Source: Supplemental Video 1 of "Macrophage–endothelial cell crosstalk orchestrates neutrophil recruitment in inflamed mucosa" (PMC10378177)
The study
The authors image the intestine of living, anaesthetised mice to ask whether macrophages, including those touching blood vessels, have any influence on how neutrophils behave at the vessel wall during inflammation. They compare mice with and without macrophages.

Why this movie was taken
It is the macrophage-intact condition, the comparison for a macrophage-depleted movie. The mouse is a CX3CR1-EGFP reporter given LPS (100 µg, intraperitoneal, 24 h) to inflame the intestine. Spinning-disk intravital microscopy views the small intestine from the serosal side. Green: CX3CR1-EGFP macrophages. Blue: PECAM-1 (CD31) antibody, outlining the vessels. Red: low-dose fluorescent anti-Ly6G antibody, labelling neutrophils. Single panel; the printed clock runs from 0 to 30 s over 17 frames, so about 1.9 s per frame if evenly spaced. No scale bar is visible in the two frames checked; the methods say venules of 30-50 µm were analysed.

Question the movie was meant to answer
How do individual neutrophils behave in and around the vessels over 30 s, and where are they relative to the vessel wall and the macrophages?

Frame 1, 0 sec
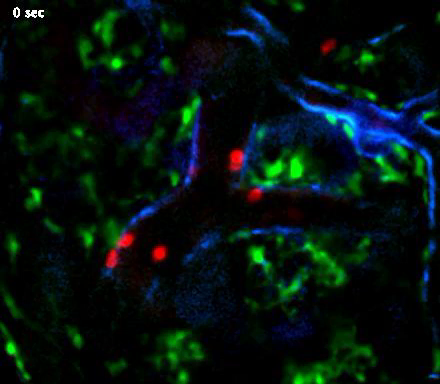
Neutrophils here travel in blood through a branching vessel in the wall of an inflamed small intestine. PECAM-1 marks the endothelial lining, which outlines a wide, three-armed junction, probably a venule, beside a network of narrower vessels. In inflamed venules generally, endothelial selectins slow passing neutrophils into rolling; chemokines then activate their integrins, which bind ICAM-1 for arrest, crawling and sometimes exit into tissue. Resident macrophages can shape these steps by releasing cytokines and chemokines, or by restraining inflammation. The comparison with depleted mice asks which influence, if any, they have here.

After 24 h of LPS, neutrophils are already at the wall. Two Ly6G-labelled cells sit close together along one side of the lower branch, and another is at the corner where the side branch opens. Along one lining of the upper branch lies a signal too long for one rounded cell, probably two overlapping neutrophils, and a dimmer cell touches the opposite lining. A further cell appears in the lumen, away from the lining in this optical plane. CX3CR1-EGFP macrophages remain outside the lumen, some flattened against the vessels; a few lie just across the endothelium from neutrophils. All the neutrophils around this junction appear intravascular, but one frame cannot separate rolling from firm adhesion, or show flow direction.

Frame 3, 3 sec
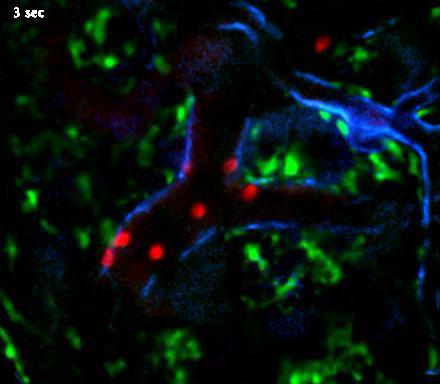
Neutrophils in this vessel are now separating into firmly held cells and at least one that keeps travelling. Of the two neutrophils overlapping by the upper lining, one leaves and crosses the junction toward the lower branch, covering about four cell diameters by 3 s, which suggests blood runs that way. This pace is probably too slow for free flow and fits rolling, in which selectin bonds form at the front and break behind, perhaps along the vessel's roof or floor. A loosely attached cell released from the wall is also possible. The other stays by the lining, although their overlap hides which of the two left.

The lower-branch pair, the corner cell and the dim cell on the opposite upper wall hold their places once tissue drift is allowed for, consistent with integrin-mediated arrest. The apparently luminal neutrophil also stays put, so it is probably attached above or below the optical plane. In the side branch's lumen, a faint, blurred Ly6G signal shifts about one cell diameter toward the junction and is gone by 3 s, possibly another passing neutrophil out of focus. Macrophages show no clear movement, and any influence on arrest remains untested here.

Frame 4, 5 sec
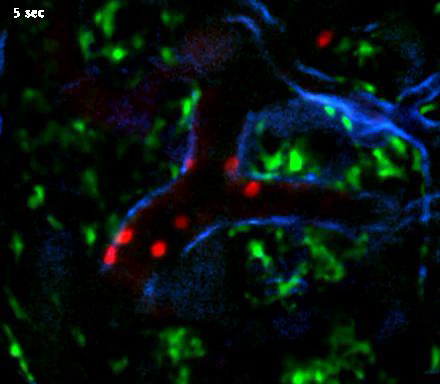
The travelling neutrophil keeps rolling into the lower branch while its neighbours stay bound, so rolling and arrest coexist within a few cell diameters of the same endothelium. After allowing for tissue drift, it advances roughly one and a half cell diameters in about 2 s, in the same direction as before. That continued slow progress supports selectin-mediated rolling over free flow. It is also slowing: just before, it covered about two and a half diameters in the same time, as could happen when more bonds form with the wall, though some travel may be in depth and so hidden. Its Ly6G signal dims while nearby cells stay bright, so it has probably tilted out of focus along the curved roof or floor of the vessel.

The lower-branch pair, the apparently luminal cell and the corner cell hold position, as does the cell beside the upper lining. The dimmer cell on the upper branch's opposite wall also stays. None visibly crosses the endothelium. More PECAM-1 lining appears along the side branch as the focal plane shifts, and perivascular macrophages remain in place.

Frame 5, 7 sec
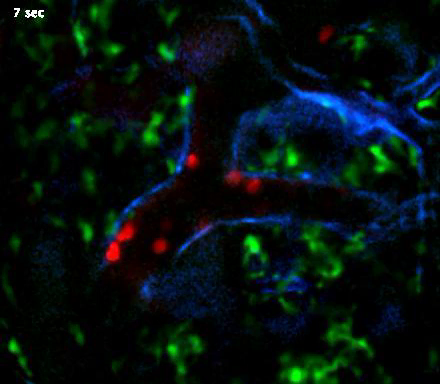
A second neutrophil has started to move, so holding still for a few seconds here need not mean firm arrest. The Ly6G-labelled cell that stayed beside the upper lining slides about one cell diameter along the endothelium in 2 s, ending at the bend almost touching the corner cell. If it is 8-10 µm wide, that is roughly 4-5 µm/s, far faster than typical crawling (around 10 µm per minute) and within the range of slow rolling, where E-selectin and partly activated LFA-1 drag on the cell. Its downstream direction matches the first roller, which is probably the very faint cell about another diameter along.

The lower-branch pair, luminal cell and corner cell still hold. The small signal on the opposite upper wall now appears as a whole, attached neutrophil, probably brought into focus; its apparent gap from PECAM-1 may come from tissue motion between colour exposures. A faint new Ly6G signal meets the junction's lower lining, perhaps an arriving or out-of-focus cell.

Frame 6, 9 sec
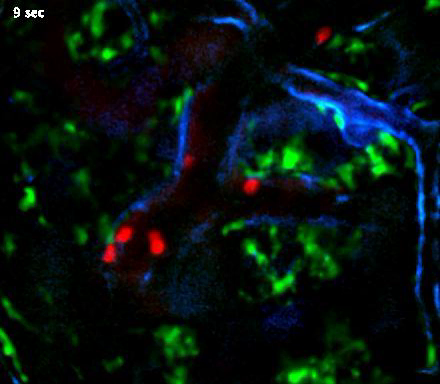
The first rolling neutrophil has probably caught up with the held cell in the lower branch's lumen. That cell's round Ly6G signal is now longer and brighter, extending toward where the faint roller was, while the nearby pair keeps its shape. Such a meeting means less than one cell diameter of travel in about 2 s, so the roller may be slowing. A bound leukocyte can slow an arriving one through PSGL-1-L-selectin contacts, but this could be simple overlap in depth.

The second roller has vanished from the bend, leaving the corner cell bright and in place. It may have rolled on or left the optical plane. Tissue motion has clearly changed the depth: new PECAM-1-lined vessels and macrophages along the walls come into view, so this is not macrophage recruitment. The same shift could explain why the upper-wall neutrophil dims and the faint lower-lining signal disappears; neither shows detachment. The lower-branch pair still holds.

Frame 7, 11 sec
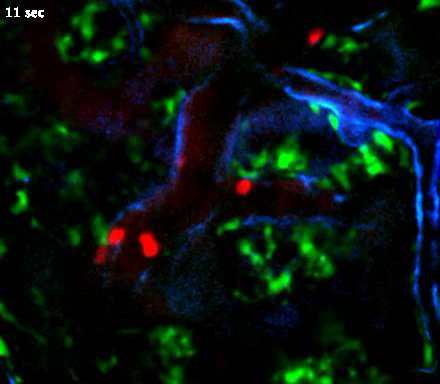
The neutrophils still in view are holding on, and this interval brings no clear new rolling. The corner cell, the lower-branch pair and the luminal cell all shift together with nearby tissue, so there is almost no movement relative to the endothelium, as expected if integrins hold them against flow. The luminal cell's Ly6G signal stays long and bright, and nothing emerges downstream. A roller merely passing in depth should probably have separated by now, so this modestly favours its having stopped against the held cell, though one elongated neutrophil would look the same.

The lower member of the pair and the upper-wall cell dim in place, more likely leaving focus than detaching. The second roller has not reappeared. Faint Ly6G haze fills the lumen, probably unbound antibody or blurred passing cells. A separate neutrophil beside macrophages, away from the junction, also keeps its place; with no complete PECAM-1 outline around it, it could be in tissue or in an out-of-plane vessel. Macrophages stay put.

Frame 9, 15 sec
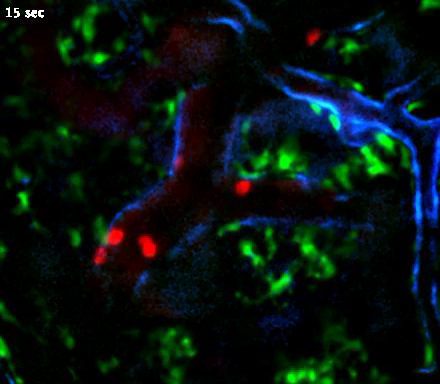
Integrin-mediated arrest still fits the neutrophils around this junction, and no new roller appears over these 4 s. The corner cell, lower-branch pair and luminal cell keep their places against the endothelium, and the upper-wall cell remains, still dim. These five have now stayed put for 15 s despite flow, although slow crawling of around 10 µm per minute [PMC4007766] would move a cell less than 1 µm in this interval and go unnoticed. The pair's lower member brightens again in place, so its earlier dimming was focus rather than detachment.

The elongated luminal signal now shows a slight notch between two lobes. The lobes keep about the same spacing, two-thirds of a cell diameter, that they have had since the roller arrived. That strengthens the idea that the roller stopped against a held neighbour, but one deformed neutrophil is possible. More PECAM-1 lining on the opposite side of the lower branch places it between both walls, so it is probably attached to the roof or floor. Perivascular macrophages stay put, and no neutrophil visibly crosses the endothelium.

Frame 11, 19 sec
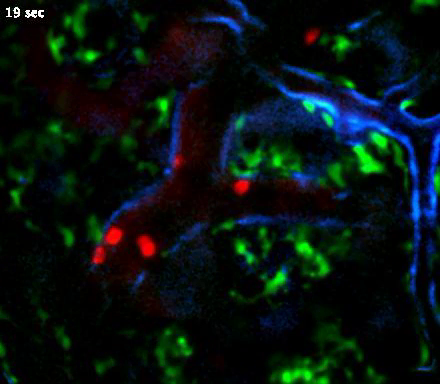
Firm arrest continues to dominate this stretch of endothelium: the corner neutrophil, the lower-branch pair and the luminal cell have now held for 19 s, and no new roller appears. All four, along with the neutrophil away from the junction, shift together by less than half a cell diameter, which is tissue drift rather than crawling. PECAM-1 and the EGFP macrophages shift farther than the Ly6G signal, most likely because the gut moves between colour exposures, so small changes in the gap between a neutrophil and the lining or a macrophage cannot be read as detachment or contact.

The luminal signal's notch is harder to see, but it still has a brighter and a dimmer lobe at an unchanged spacing. A cell merely passing at another depth should have separated by now, so a roller arrested against the held neutrophil remains the better reading, with one stretched cell not excluded. The upper-wall cell brightens slightly in place, consistent with focus and continued attachment. No neutrophil visibly enters the tissue, and the macrophages show no independent movement.

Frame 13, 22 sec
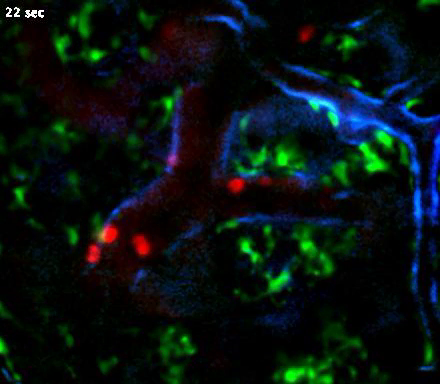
A new neutrophil has probably come into view along the side branch. A small, dim Ly6G signal now lies under that branch's upper lining, a little under two cell diameters beyond the corner cell, where only diffuse haze lay 2 s earlier. It could be a slow roller, or a cell passing or shifting briefly into focus. The faint patch farther along the same lining has been there for many seconds and remains now, so it is probably not this cell's earlier position; neither speed nor direction can be given.

The corner cell, lower-branch pair and luminal cell still hold at 22 s. The luminal signal keeps its two lobes at the same spacing, which favours two touching neutrophils without proving it. The upper-wall cell now overlaps PECAM-1, and one of the pair overlaps macrophage EGFP. Because all the Ly6G cells shift opposite to the macrophages, this is motion between exposures, not evidence of transmigration or new contact.

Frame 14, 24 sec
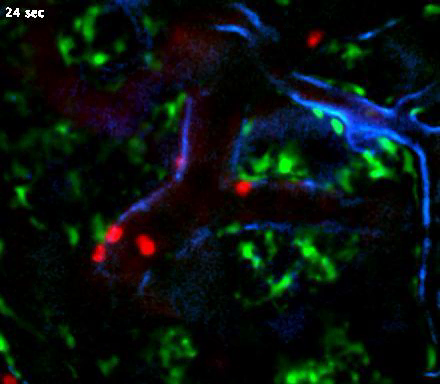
The possible newcomer in the side branch does not settle beside the corner neutrophil, so its contact with the endothelium was brief or only briefly in focus. Its small Ly6G signal is gone after 2 s, while the corner cell keeps much the same size and brightness, giving no sign that it captured the newcomer. The cell may have rolled past or let go into the flow, or left the optical plane.

The corner cell, lower-branch pair and luminal cell now reach 24 s in place, and the upper-wall cell stays on its PECAM-1 lining. The pair's earlier overlap with macrophage EGFP has opened again without the neutrophils moving along the wall, as expected from gut motion between exposures. Far from the junction, a Ly6G-labelled neutrophil appears beside a short PECAM-1 segment at the edge of view, either travelling or brought in by tissue motion. Macrophages along the narrower vessels stay put.

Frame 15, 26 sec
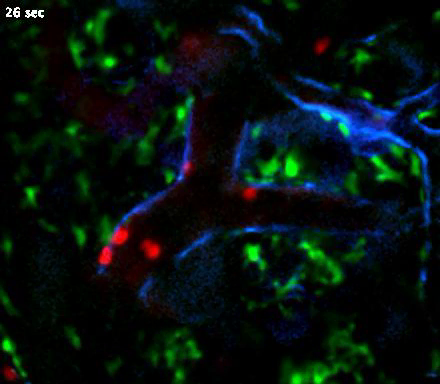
Arrest persists, and each neutrophil at the junction keeps its place along the endothelium. As more PECAM-1 lining comes into focus, the lower-branch pair lies along its inner face, and the upper-wall cell, which had seemed to sit on or just outside the lining, now appears on the luminal side. Neither has moved appreciably once the shared tissue drift is allowed for, so the switch reflects gut motion between exposures, not a cell crossing back, and one frame cannot fix their side of the wall. Across the movie so far, the corner cell has always been luminal, and the upper-wall cell and the pair's upper member usually so; the pair's lower member straddles the lining. Some macrophages lie just across the endothelium from the pair, near enough for local signalling, though this does not show that any occurs.

The corner cell also holds at 26 s. The luminal signal's two lobes are easy to see again, probably two touching neutrophils. The blurred Ly6G signal in the far upper branch shifts with the tissue, so it is not a visible arrival. The distant neutrophil at the edge of view may have slid up to a cell diameter along its vessel, but it was cut off before, so this is uncertain.

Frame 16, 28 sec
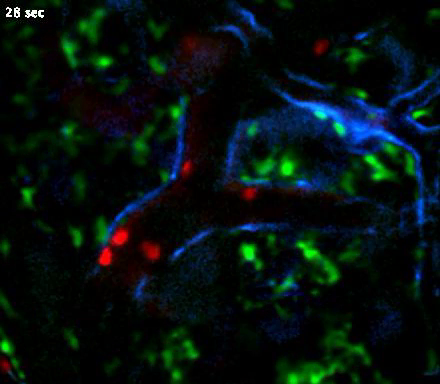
Most neutrophils at the junction stay arrested at 28 s, while a neutrophil in a separate vessel far from it now appears to move on its own. That Ly6G-labelled cell advances roughly two-thirds of a cell diameter along a narrow vessel flanked by macrophages, whereas the macrophages beside it and the arrested neutrophils elsewhere barely shift that way. This strengthens the earlier hint of sliding. At 8-10 µm per cell it is about 3 µm/s, too fast for typical crawling and consistent with slow rolling, although the cell sits at the edge of view, where part of it may be cut off and local tissue motion is possible.

The corner cell, lower-branch pair and luminal cell keep their places, and the upper-wall cell brightens on the luminal side of its PECAM-1 lining. The small gap opening beside the pair comes from PECAM-1 shifting while the neutrophils stay put, so it is motion between exposures, not detachment. The luminal signal dims as it leaves focus, but its fainter lobe is still there beside the brighter one, so neither partner has visibly detached. None visibly enters the tissue.

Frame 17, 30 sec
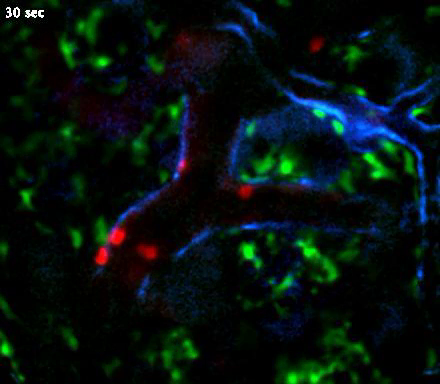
Five neutrophils now meet the usual intravital criterion for firm adhesion, about 30 s without moving [PMC5437312]: the corner cell, the lower-branch pair, the luminal cell and the upper-wall cell. The second lobe against the luminal cell has stayed for 21 s since the first roller reached it, so it is probably that roller, now arrested; the pair's long axis has turned slightly, as if one partner pivots on the other. Integrin-ICAM-1 bonds are the likely anchor, though neither is labelled. Both clear rollers appeared in the first 7 s, so most neutrophils tracked here are adherent, and none visibly exits into tissue.

The Ly6G cells shift together one way while PECAM-1 shifts the other, putting the upper-wall cell and the lower-branch pair back over the lining. This is gut motion between exposures, not transmigration. The distant neutrophil has left view, but the shared drift would carry most of it past the edge, so its rolling remains unconfirmed. Macrophages stay beside the vessels; whether they influence adhesion needs the depleted mice.

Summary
In inflamed venules generally, selectins slow blood neutrophils into rolling, and activated integrins then hold them to the endothelium. Here, 24 h after LPS, rolling and arrest occur within a few cell diameters of each other in a PECAM-1-lined junction. From 0 to 5 s, one Ly6G-labelled neutrophil probably rolls from the upper branch toward the lower, slowing from about two and a half to one and a half cell diameters per 2 s. By 7 s its former neighbour, apparently still until then, has slid along the lining; it is gone from view by 9 s. At 9 s the first roller has probably stopped against the held luminal cell, whose signal turns two-lobed and stays so to 30 s. Adhesion dominates: the corner cell, lower-branch pair, luminal cell and upper-wall cell hold from 0 to 30 s. Brief signals in the side branch (0-1 and 22 s) and a distant vessel (24-28 s) may be further rollers. Macrophages remain outside the junction's lumen, some beside its wall, without independent movement. No neutrophil visibly exits.

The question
The movie answers this partly. Behaviour is fairly clear: five neutrophils stay put for 30 s (compare 0, 15 and 30 s), and two move early, probably by rolling (0-7 s), one of which probably then arrests. Most of those tracked are therefore adherent at or near the endothelium, some just across it from macrophages (7 and 30 s). Gut motion between exposures shifts PECAM-1 relative to Ly6G, so single frames mislead about position; over the whole movie the luminal and corner cells are inside, the upper-wall cell and the pair's upper member are mostly on the luminal side, and the pair's lower member stays uncertain. Slow crawling would be missed in 30 s, and one held neutrophil beside macrophages away from the junction cannot be placed in tissue or vessel. Macrophage influence cannot be judged from this movie. In the companion macrophage-depleted movie most neutrophils change place between frames and only a few hold, which fits macrophages supporting adhesion, but one field per condition cannot establish it.

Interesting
1. The luminal neutrophil's signal becomes two-lobed as the roller arrives (9 s) and keeps the same lobe spacing to 30 s. An adherent cell may have captured another through PSGL-1-L-selectin contacts, which let flowing neutrophils tether to other neutrophils in vitro [PMC5437312]. Confidence is moderate that there are two cells, low for the mechanism, since one deforming cell would look similar. Fast z-stacks with a nuclear label, then L-selectin blockade, would test it.

2. The second roller appears to stay by the upper lining until 5 s, though overlap hides it at 0 s, then slides by 7 s. This may be transient arrest through partly activated LFA-1. Confidence is moderate for the movement, low for the mechanism. Faster imaging with LFA-1 or E-selectin blockade would test it.

3. Held neutrophils sit at the branch corner and as an adjoining pair, with macrophages close by. Low shear or local chemokine could favour these sites. Confidence is low with so few cells. Mapping adhesion against flow, branch geometry and macrophage contacts across many venules, compared with randomised positions, would separate these.

